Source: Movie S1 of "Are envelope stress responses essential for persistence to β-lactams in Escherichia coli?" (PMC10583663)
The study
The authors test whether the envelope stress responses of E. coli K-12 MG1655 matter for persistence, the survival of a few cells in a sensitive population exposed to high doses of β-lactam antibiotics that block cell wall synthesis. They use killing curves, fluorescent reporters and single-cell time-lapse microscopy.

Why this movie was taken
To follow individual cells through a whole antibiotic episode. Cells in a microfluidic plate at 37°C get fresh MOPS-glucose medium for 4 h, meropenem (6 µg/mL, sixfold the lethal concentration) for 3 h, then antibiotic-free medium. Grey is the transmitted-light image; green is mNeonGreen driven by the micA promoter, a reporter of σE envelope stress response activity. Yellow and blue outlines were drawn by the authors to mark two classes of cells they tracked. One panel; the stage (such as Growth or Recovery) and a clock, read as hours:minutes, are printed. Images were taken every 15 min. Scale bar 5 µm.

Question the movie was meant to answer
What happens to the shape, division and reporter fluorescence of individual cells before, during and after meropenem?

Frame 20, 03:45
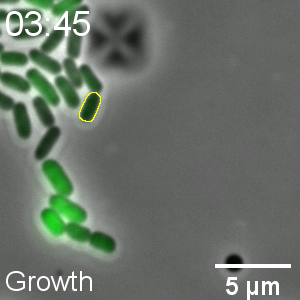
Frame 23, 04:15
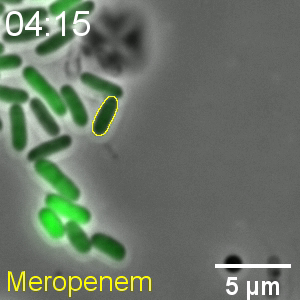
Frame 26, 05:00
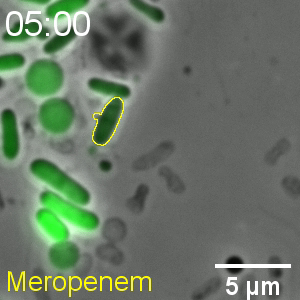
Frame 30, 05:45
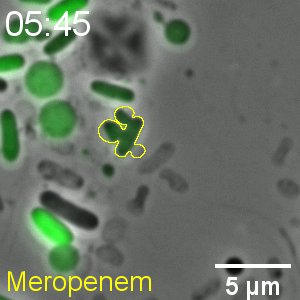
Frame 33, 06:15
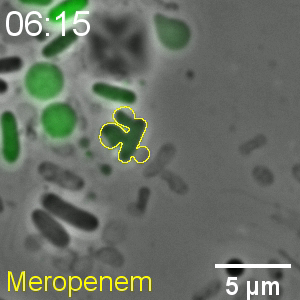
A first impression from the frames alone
Within one sister lineage, time of failure under meropenem follows the pre-drug rank of growth and σE output, and the mode of death shifts too. Seen: the two dimmer, faster-growing cells fail first (one is a sphere by 04:30, the other is gone by 05:00). The bright cell nearest the colony, which had begun growing and dimming, is an empty envelope by 05:15-05:30. The intermediate cell loses reporter by 05:45, and the brightest, slowest cell does so by 06:15. The fast cells round or lyse, while the two slowest lose mNeonGreen but stay rods. Known: β-lactam lysis generally scales with growth rate. Inference: a graded, heritable growth state sets both the timing and the type of death. High σE may only accompany slow growth, or it may delay failure without preventing it. This is one lineage of five cells.

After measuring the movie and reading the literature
Slower-dividing bacteria keep their shape longer under meropenem
In one family of five bacteria the faster growers visibly failed first under meropenem, and the paper's own plots of 25 survivors show the same link to earlier division, with stress-reporter brightness adding nothing detectable of its own.

Two limits come first. The order seen in this family of five bacteria depends on the endpoint, and nothing here tests cause.

All five quoted events are there. One dim cell (D) is round by 04:30, its sister (E) is lost by 05:00, a third (A) is a pale ghost at 05:15, and the two brightest (B, C) lose reporter at 05:45 and 06:15 as dark rods. Growth before the drug was about 0.6, 0.5, 0.3 and 0.1 per hour for D/E, A, B and C. First visible failure agrees with growth in 9 of 9 untied pairs and with reporter in 9 of 10. If reporter loss is the endpoint for every cell, growth agrees in only 6 of 9 pairs, because the round cell keeps its reporter as long as the slowest one.

In the surrounding colony, reporter does not predict failure (rho 0.26, 12 cells), and growth gives only a non-significant trend (rho -0.57, 8 cells, largely resting on two of them). Three dim neighbours outlasted both bright cells and lost reporter as rods, two of them after elongating normally at first in the drug. So high σE is not needed for late failure.

The larger sample is in the paper's Fig S4. I read 25 survivors by eye. Those that divided more before the drug lost rod shape earlier (rho -0.71); 12 of 15 with three or fewer divisions lost it late or never, against 1 of 10 with four or more. Reporter also correlates (0.49), but not once divisions are included (-0.13). Among the 19 that lost shape the two cannot be separated. These are survivors, so they do not show what kills the majority, and time since last division is entangled with growth.

Heritable is the wrong word for this lineage: the slowest cell and the mother of the two fastest are sisters, and the slowest sped up in the drug before failing. That growth sets the type of death is untested beyond five cells, and one of the three faster cells kept a rod outline.

The paper prints the S4 data but I found no statement of this link; it says σE does not mark persisters and leaves open a role in coping for longer. Growth-linked β-lactam lysis is known (PMC10333910), as is a death-mode shift with growth (PMC9927147), while one study found no growth-death correlation (PMC12864937). What is left is a meropenem case of a known rule, with σE as a bystander over 25 lineages.

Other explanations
1. Cell-cycle stage (about 10%): D and E separated at about 03:45. In Fig S4 later last division goes with earlier shape loss (rho -0.60), so it is entangled with growth. AGAINST: does not order A, B, C; persister Y divided at about 3.75 h and never lost shape.

2. σE itself delays failure (about 5%). FOR: raw reporter correlations 0.49 (25) and 0.61 (19); 11 of 14 bright (5000 AU or more) against 2 of 11 dim persisters late or never. AGAINST: no reporter effect over 25 once divisions are included; rod-keepers not significantly brighter than the rest (medians 6300 and 4500, p 0.32); dim neighbours 4, 6 and 11 outlast B and C; ethanol pre-induction gave no σE-linked protection. Not excluded among the 19.

3. Chance or endpoint choice in this lineage (about 10%). FOR: n=5, 15 min sampling, endpoint dependence. AGAINST: Fig S4 trend.

4. Dilution of a stable protein explains the inverse growth-reporter link (contributes). AGAINST as sole cause: total signal 03:15-03:45 rises more in C (44.8k to 58.2k) and B (51.7k to 63.6k) than A (46.0k to 54.0k), though glow from touching cells inflates this.

5. Death mode set by pre-drug rank. FOR: in the lineage 2 of 2 slow cells stay dark rods. AGAINST: 1 of 3 faster cells (A) keeps its rod outline; 3 of 3 dim long-lasting neighbours (4, 6, 11) lose reporter as rods; bright colony cell 1 rounds at 04:45; in Fig 3a bright spheres exist at 04:30 (identity inferred).

6. Bleaching, focus or saturation. AGAINST: drops happen cell by cell while touching neighbours stay bright.

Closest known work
All opened as passages.
PMC10333910, nearest: single-cell lysis under β-lactams depends on length reached, critical length does not change with elongation rate, 'a simple explanation for why faster-growing cells are more susceptible'; cites Tuomanen 1986 and Lee 2018. Same: faster growth, earlier failure. Differs: other drugs, lysis not shape loss, no σE reporter.
PMC9927147: ampicillin lyses growing E. coli; membrane disruption in non- or slow-growing cells at high dose. Same: mode shifts with growth. Differs: stationary-phase cells, drug, readout.
PMC12864937: uropathogenic E. coli with ampicillin; no correlation of death rate with growth rate. The closest to the proposed check, and it goes against.
PMC12172483: growth and stress reporters anticorrelated; ciprofloxacin.
PMC12074638: growing ampicillin persisters, some rod, some L-form-like, dividing slightly slower before drug.
PMC8372035: bulge and lysis mechanics.
Left as new: for meropenem, division history against time of shape loss in 25 persisters, and the reporter adding nothing over the 25 once divisions are counted.

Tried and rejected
My first version stopped at the movie and judged the link weaker; Fig S4 page 5, unopened then, changed that. Automatic segmentation merged touching cells; hand-seeded watershed used. A at 04:00-04:45 leaked and was redone; C at 06:00 not used; D and E at 03:30 split badly, mother or sum used. Colony cell 4 at 03:45 and 04:30, cell 8 at 03:45, cell 2 at 04:45, cell 11 at 04:15, and the A row of a check leaked and are not used. Cell 11 reporter loss corrected from 12:00 to 10:45 and cell 13 from 05:45 to 06:00: no conclusion changed. Constant elongation at failure rejected in the lineage. Last division time tested as a rival. Searches for sister-correlated death times and σE heterogeneity gave nothing closer.

